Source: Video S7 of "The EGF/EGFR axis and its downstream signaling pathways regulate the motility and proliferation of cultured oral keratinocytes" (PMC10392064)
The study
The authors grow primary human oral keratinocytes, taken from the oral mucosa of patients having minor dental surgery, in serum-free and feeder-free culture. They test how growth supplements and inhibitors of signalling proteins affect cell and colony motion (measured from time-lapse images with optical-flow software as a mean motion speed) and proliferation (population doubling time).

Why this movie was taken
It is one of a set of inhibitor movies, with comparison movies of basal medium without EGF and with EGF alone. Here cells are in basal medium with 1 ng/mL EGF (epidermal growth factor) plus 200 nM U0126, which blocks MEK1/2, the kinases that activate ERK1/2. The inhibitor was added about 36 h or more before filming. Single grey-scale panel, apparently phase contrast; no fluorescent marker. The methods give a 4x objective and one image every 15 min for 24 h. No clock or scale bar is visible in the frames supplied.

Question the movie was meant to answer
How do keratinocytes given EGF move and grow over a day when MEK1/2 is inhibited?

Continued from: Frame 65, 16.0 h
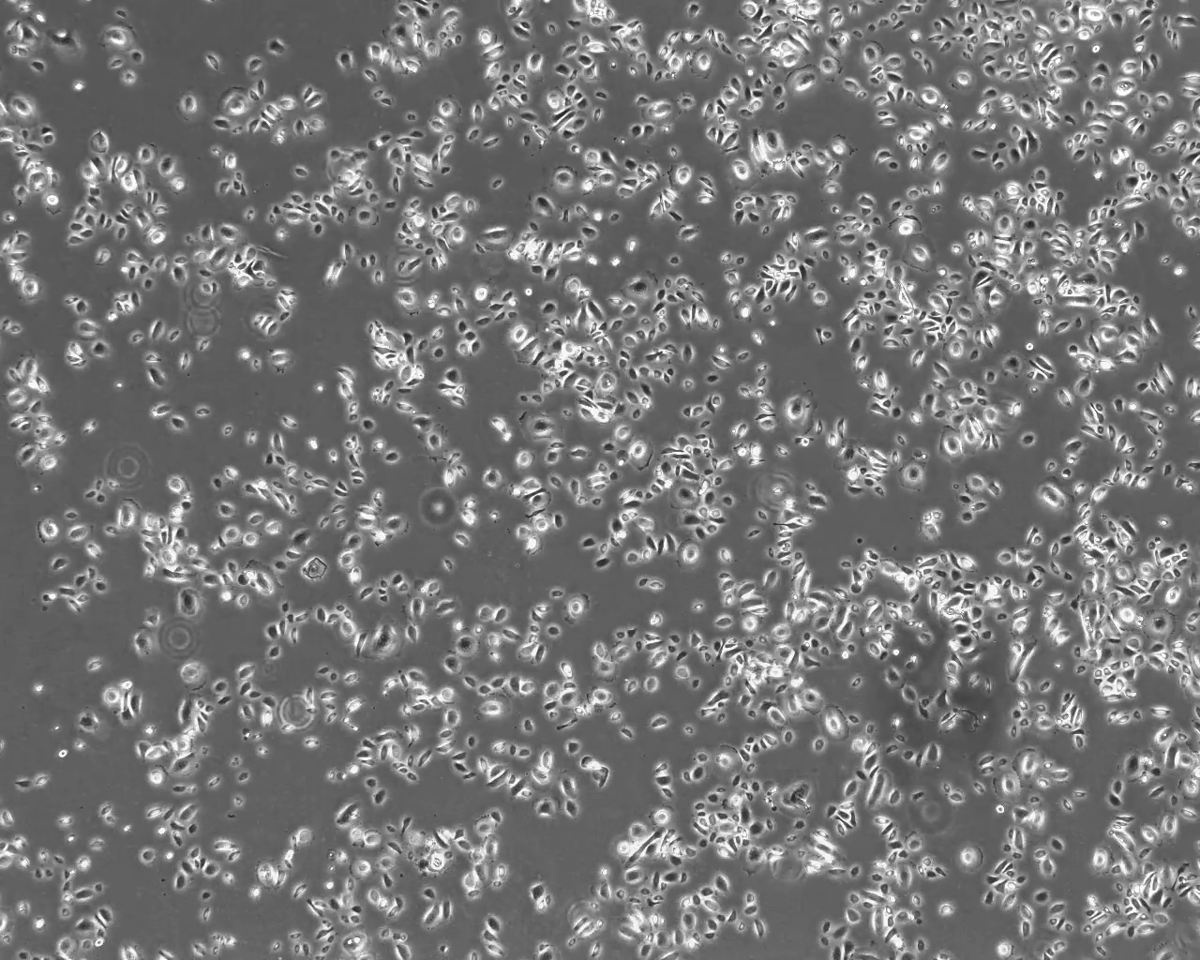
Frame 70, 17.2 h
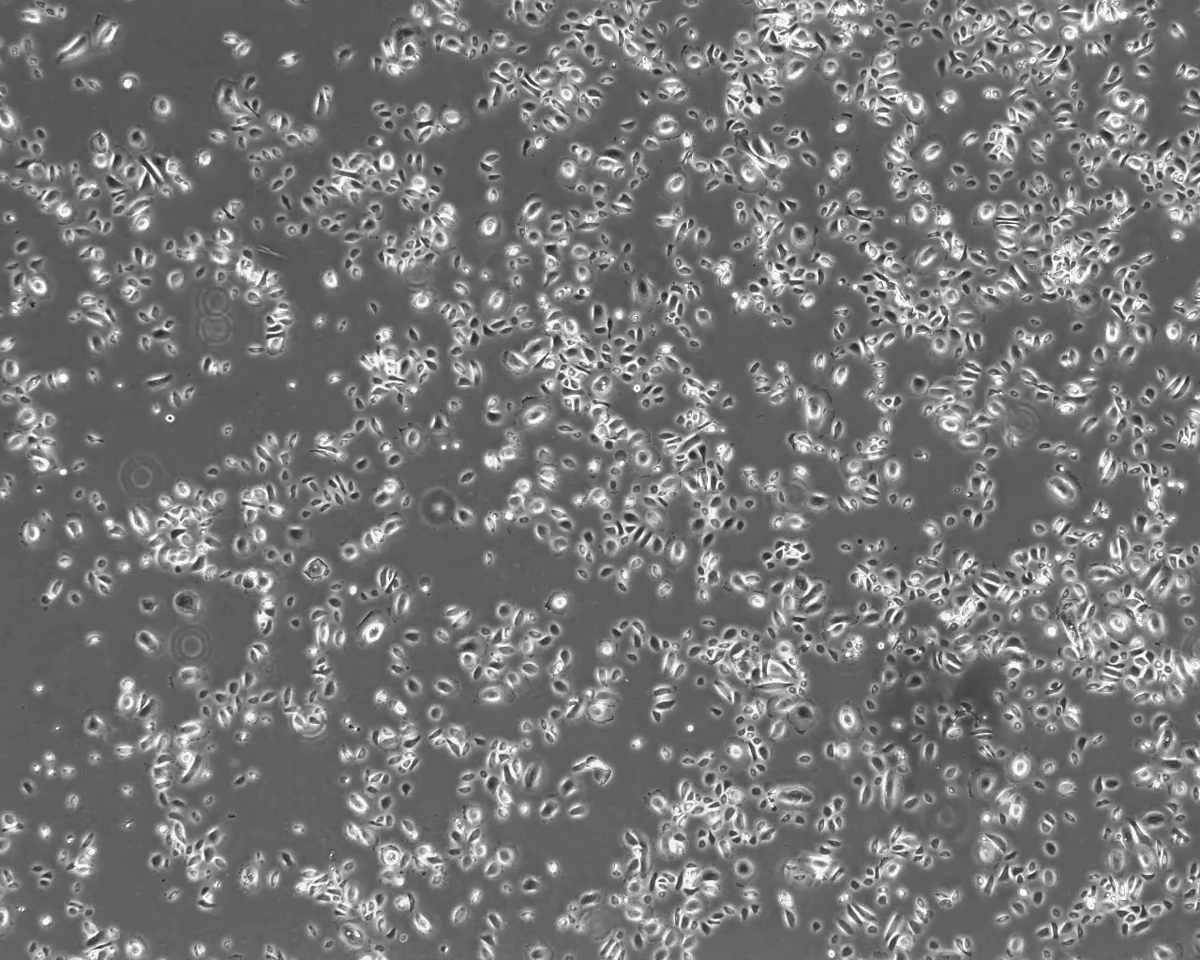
The keratinocytes keep crawling without obvious slowing, and contacts that recently held now give way. The cluster that detached into the clearing lines up flank to flank around 16.5–16.8 h, then loosens, so it stayed together for only about 1.5 h. By 17.2 h scattered cells form a thin string between it and the column, so mutual steering remains more likely than durable junctions. The narrow bridge toward the lower group also breaks, leaving a small cluster partway across.

The large cell in the clearing elongates again and creeps nearly one small-cell length further in the same direction, sideways to its long axis. It covers ground at the same rate whether rounder or longer, so its shape is a poor guide to its progress. A broad oval cell across the clearing barely moves.

Beyond the column, small cells pack into a bright knot by 17.0 h while the curved band around it opens. On the far side of the central group, a vertical chain disperses, widening the empty ground there. Toward the field's edge, a rounded cell becomes a doublet by 16.2–16.5 h and two cells by 16.8 h. Cell number is now about half as high again as at 1.5 h.

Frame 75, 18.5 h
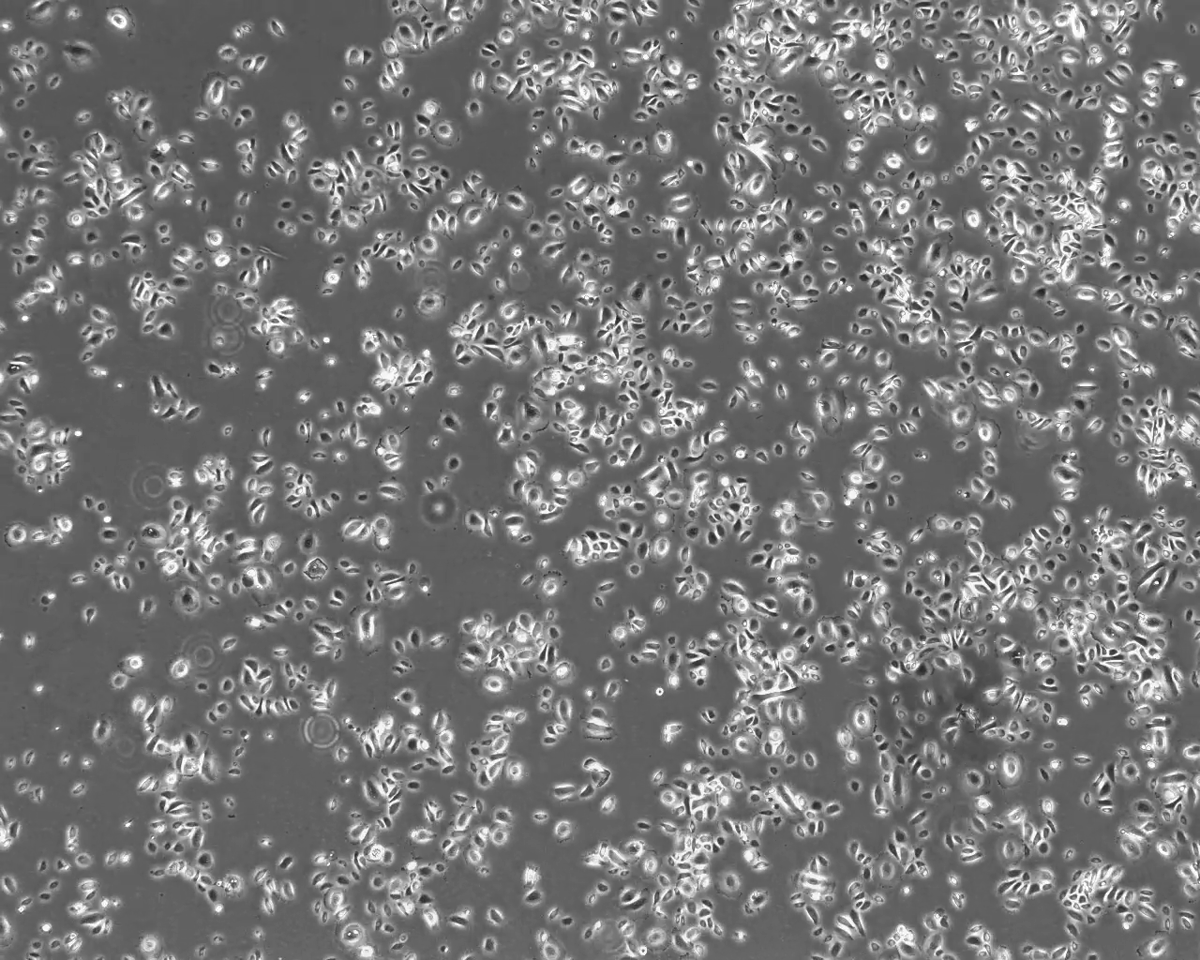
The keratinocytes keep crawling without obvious slowing, and strings of cells still change shape faster than they can bridge open ground. The thin string in the clearing curls into an arc by 18.0 h, then breaks up by 18.5 h while cells from above form another short string. This favours brief contact steering over durable junctions.

The large cell there creeps less than its own width sideways while small cells file past it, then disperse. Across the clearing, the broad oval cell swings its long axis and draws in its outline with little travel. It is therefore reshaping at a held site, and its low displacement does not mean inactivity.

Gathering continues elsewhere. Cells pack into a dense column near the field's edge from about 17.8 h. A loose group below the central group condenses into a compact cluster by 18.0 h, and both persist at 18.5 h. Transient adhesion or crowding could explain this, but proliferation adds to it: cell number is now more than half as high again as at 1.5 h. On the sparse left side, a rounded cell becomes a doublet at 17.5 h and two spreading, crawling daughters by 18.2 h, so division is not confined to the crowded areas.

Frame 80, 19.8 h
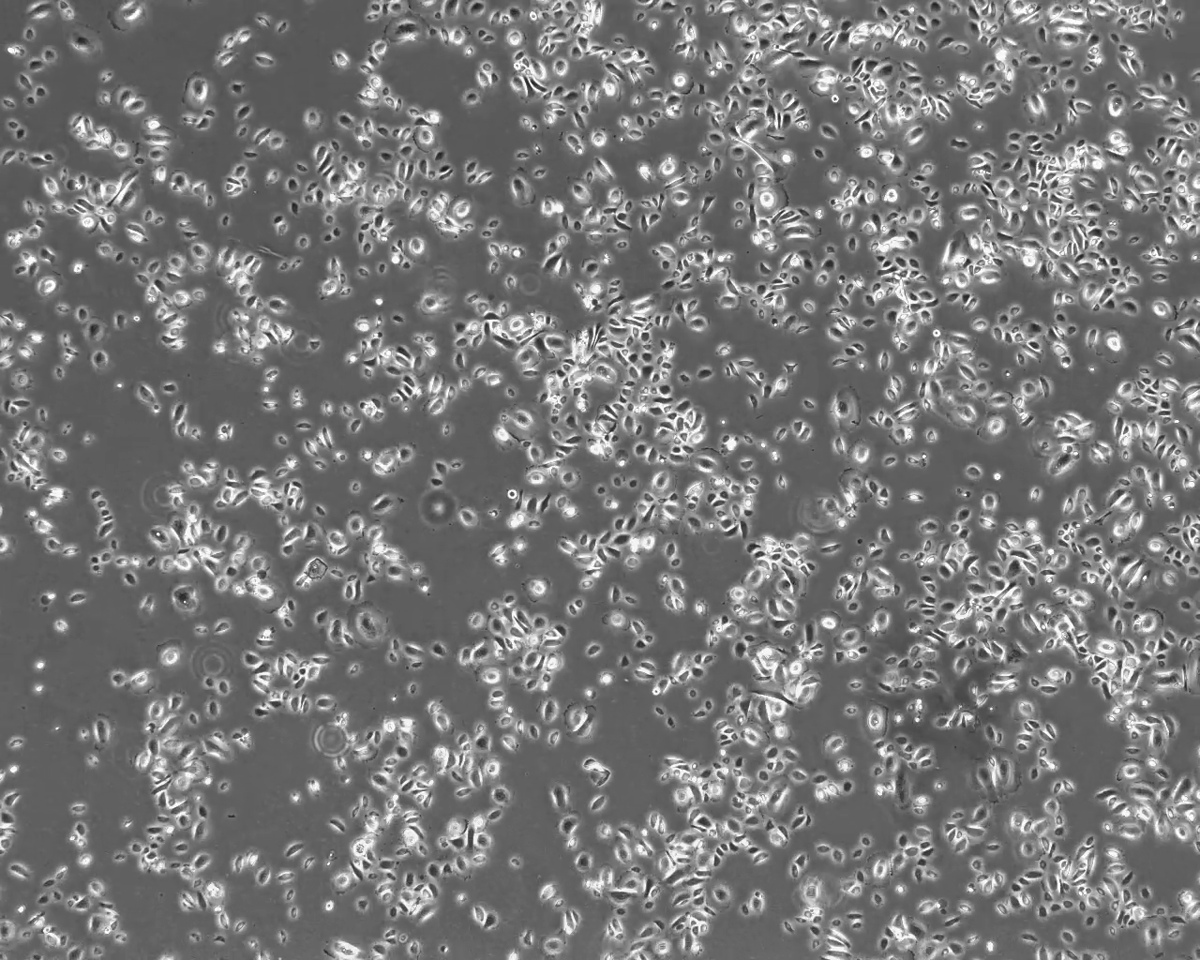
The keratinocytes keep crawling without obvious slowing, and crowding gives way again. A tight knot in the dense group nearer the field's edge opens by about 19.0–19.2 h into a broad, gap-filled patch that remains at 19.8 h. The dense column at that edge also loosens, so both gatherings were temporary. Cells that separate this readily probably have few mature junctions, although crowding alone could explain their earlier packing.

The central group changes shape without becoming a sheet. It draws into an oblique band whose lower end nears the group below. Above it, a cluster strings out into a curved file bordering empty ground, again suggesting following or contact steering.

Large cells differ. The elongated, flat cell that has been crossing the clearing keeps its course, sideways to its long axis, by less than its own width, while a narrow, stretched cell near the top holds its site as smaller neighbours reshuffle. Stronger adhesion may restrain the second more than the first. Several small cells divide in this interval: on the left side, one rounded at 18.8–19.0 h is a doublet at 19.2 h and two cells by 19.5–19.8 h. Cell number is now about 60% above that at 1.5 h.

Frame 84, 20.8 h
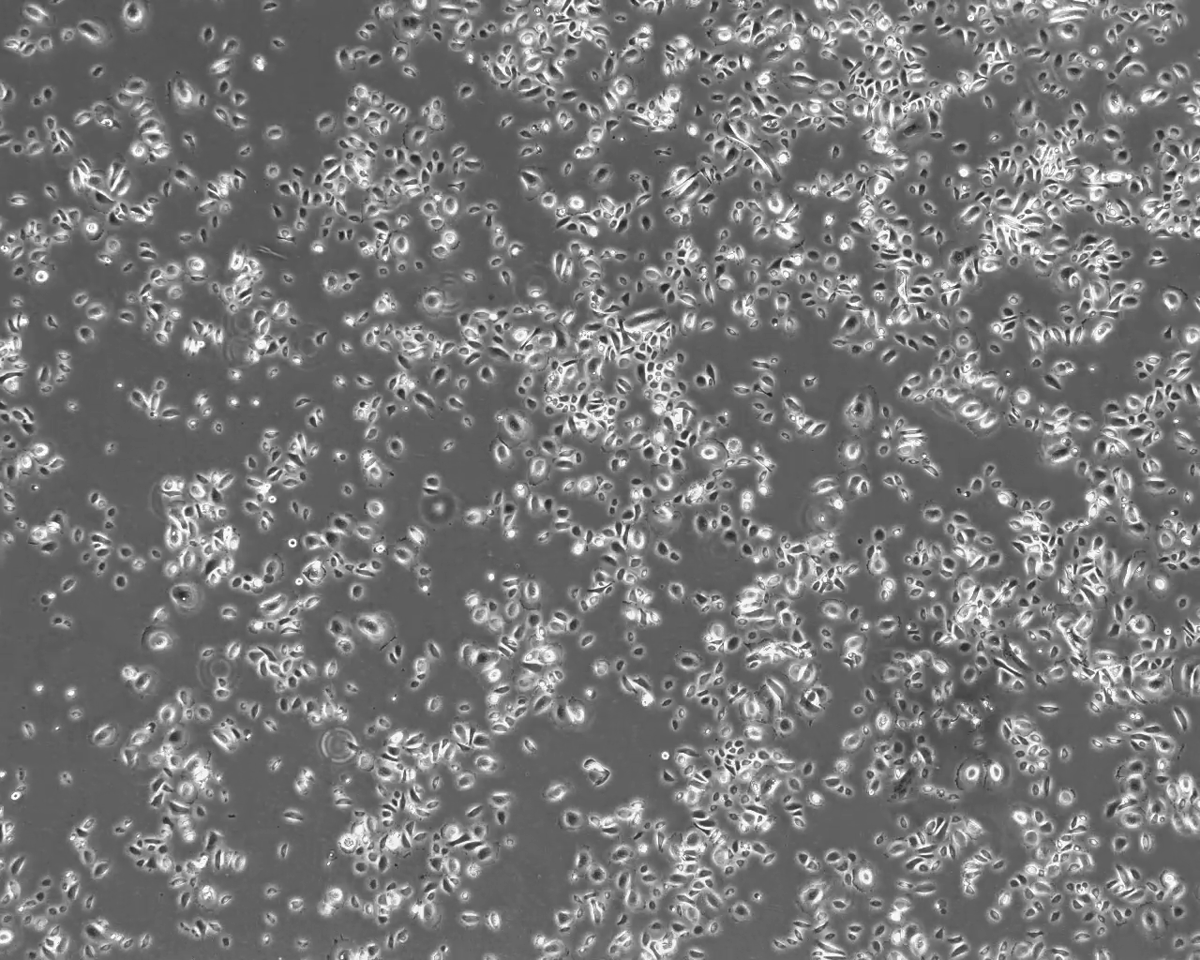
The keratinocytes keep crawling without obvious slowing, and their traffic now opens a rounded, cell-poor space in the group nearer the field's edge. From about 20.0 h cells leave this patch while others pack along its upper border. By 20.5–20.8 h they form a tight, partly aligned knot there, with looser cells curving round the space. The broad patch noted at 19.8 h has therefore recondensed locally. Movement must dominate over so short a time, probably through crowding and contact steering, although cells are also being added: within the same group, a cell that had rounded up splits into a doublet at 20.0 h and the daughters separate.

Below this space, broad, bright cells draw into an oblique row that persists from about 20.2 h. Nearby, small cells stack flank to flank and remain together to 20.8 h, so some contacts slow dispersal.

The large, flat cell between this group and the central one creeps steadily about half its width, sideways to its long axis, with its lamella spread. This supports slow but persistent polarity. The narrow, stretched cell above still holds its site. No tight sheet has formed, although cell number is now about two-thirds above that at 1.5 h.

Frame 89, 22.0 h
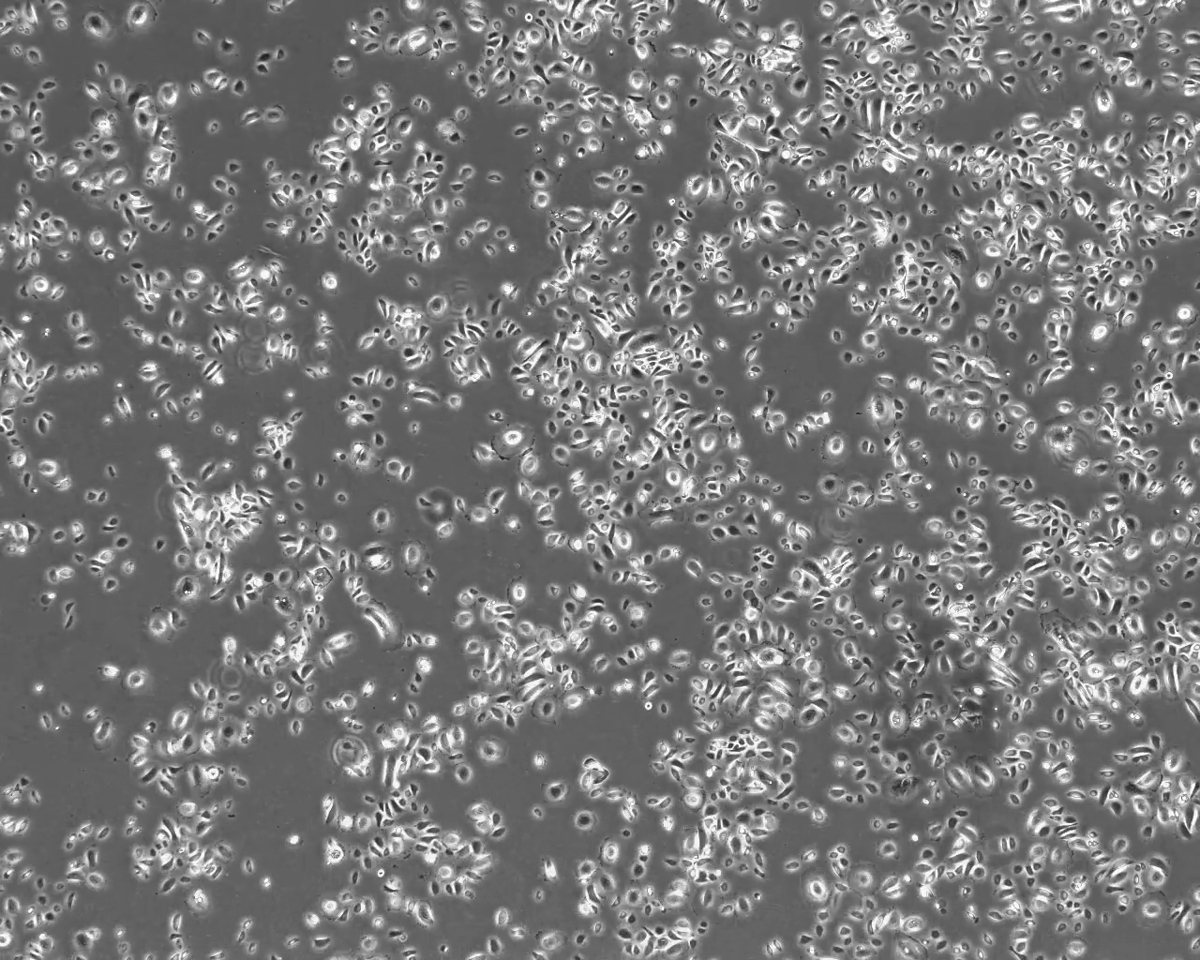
The keratinocytes keep crawling without obvious slowing, and scattered individuals now break up the rounded, cell-poor space noted at 20.8 h. Cells enter it from about 21.0 h as the tight knot on its upper border loosens. By 21.8–22.0 h a side-by-side file runs down through it, again suggesting following or contact steering. The oblique row below opens into a gap-filled patch, and the nearby flank-to-flank stack thins by 22.0 h, so those contacts only briefly slowed dispersal.

Two large cells show why spreading does not predict travel. The flat cell between this group and the central one keeps creeping the same way, over half its width. Another, beyond the opened row, spreads a broad lamella all around its body but stays in place, probably because it lacks one dominant front.

Left of the central group, loose cells condense into a compact, angular cluster that persists to 22.0 h, probably through transient adhesion or crowding. Beside it, a cell rounded at 20.8–21.0 h becomes a doublet at 21.2 h and separate daughters by 22.0 h. Cell number is now about 70% above that at 1.5 h, so division keeps pace with all this reshuffling.

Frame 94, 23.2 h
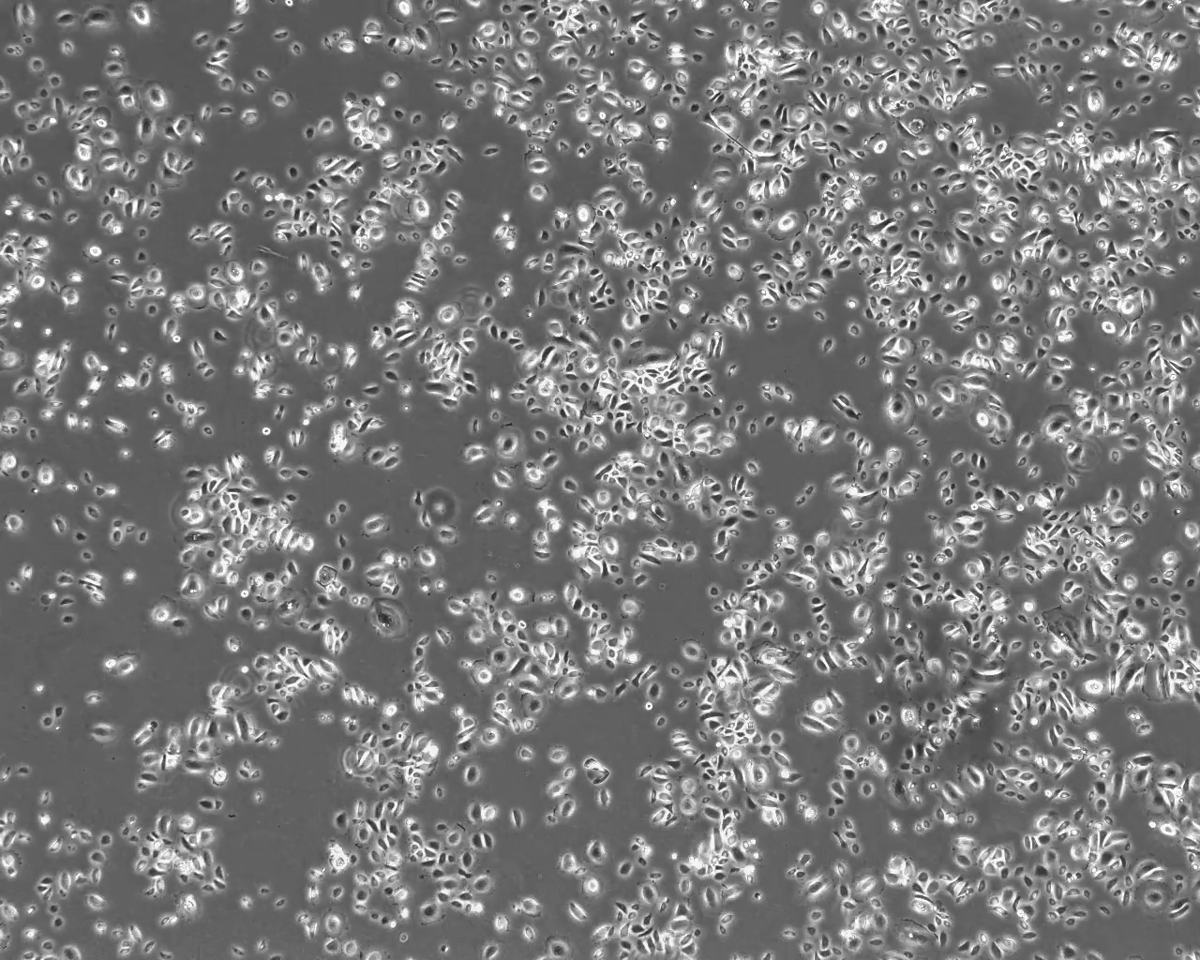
The keratinocytes keep crawling without obvious slowing, and the compact, angular cluster left of the central group again proves temporary. It loosens from about 22.5 h, and by 22.8–23.0 h cells stack side by side along its flank facing the clearing, probably following or steering one another outward. Above, another flank-to-flank file emerges by 23.0 h, and below the central group a broad, whorled patch narrows into a column.

A large, elongated cell between the loosening cluster and the central group stays in place, widens by 22.8–23.0 h and becomes rounded with a lamella all around by 23.2 h, so it has probably lost a dominant front. Beside it, a small cell that rounded to a ring by 22.8 h is a doublet at 23.0 h. The large cell keeps its lamella as it rounds, so its change is not mitotic rounding. A neighbour by the central group broadens and rounds again at a held site. Large cells thus remodel their edges without travelling.

After nearly a day no tight sheet has formed, although cell number is about three-quarters above that at 1.5 h. Rapid crawling and division evidently survive this dose, but whether U0126 slows either needs the comparison movies.

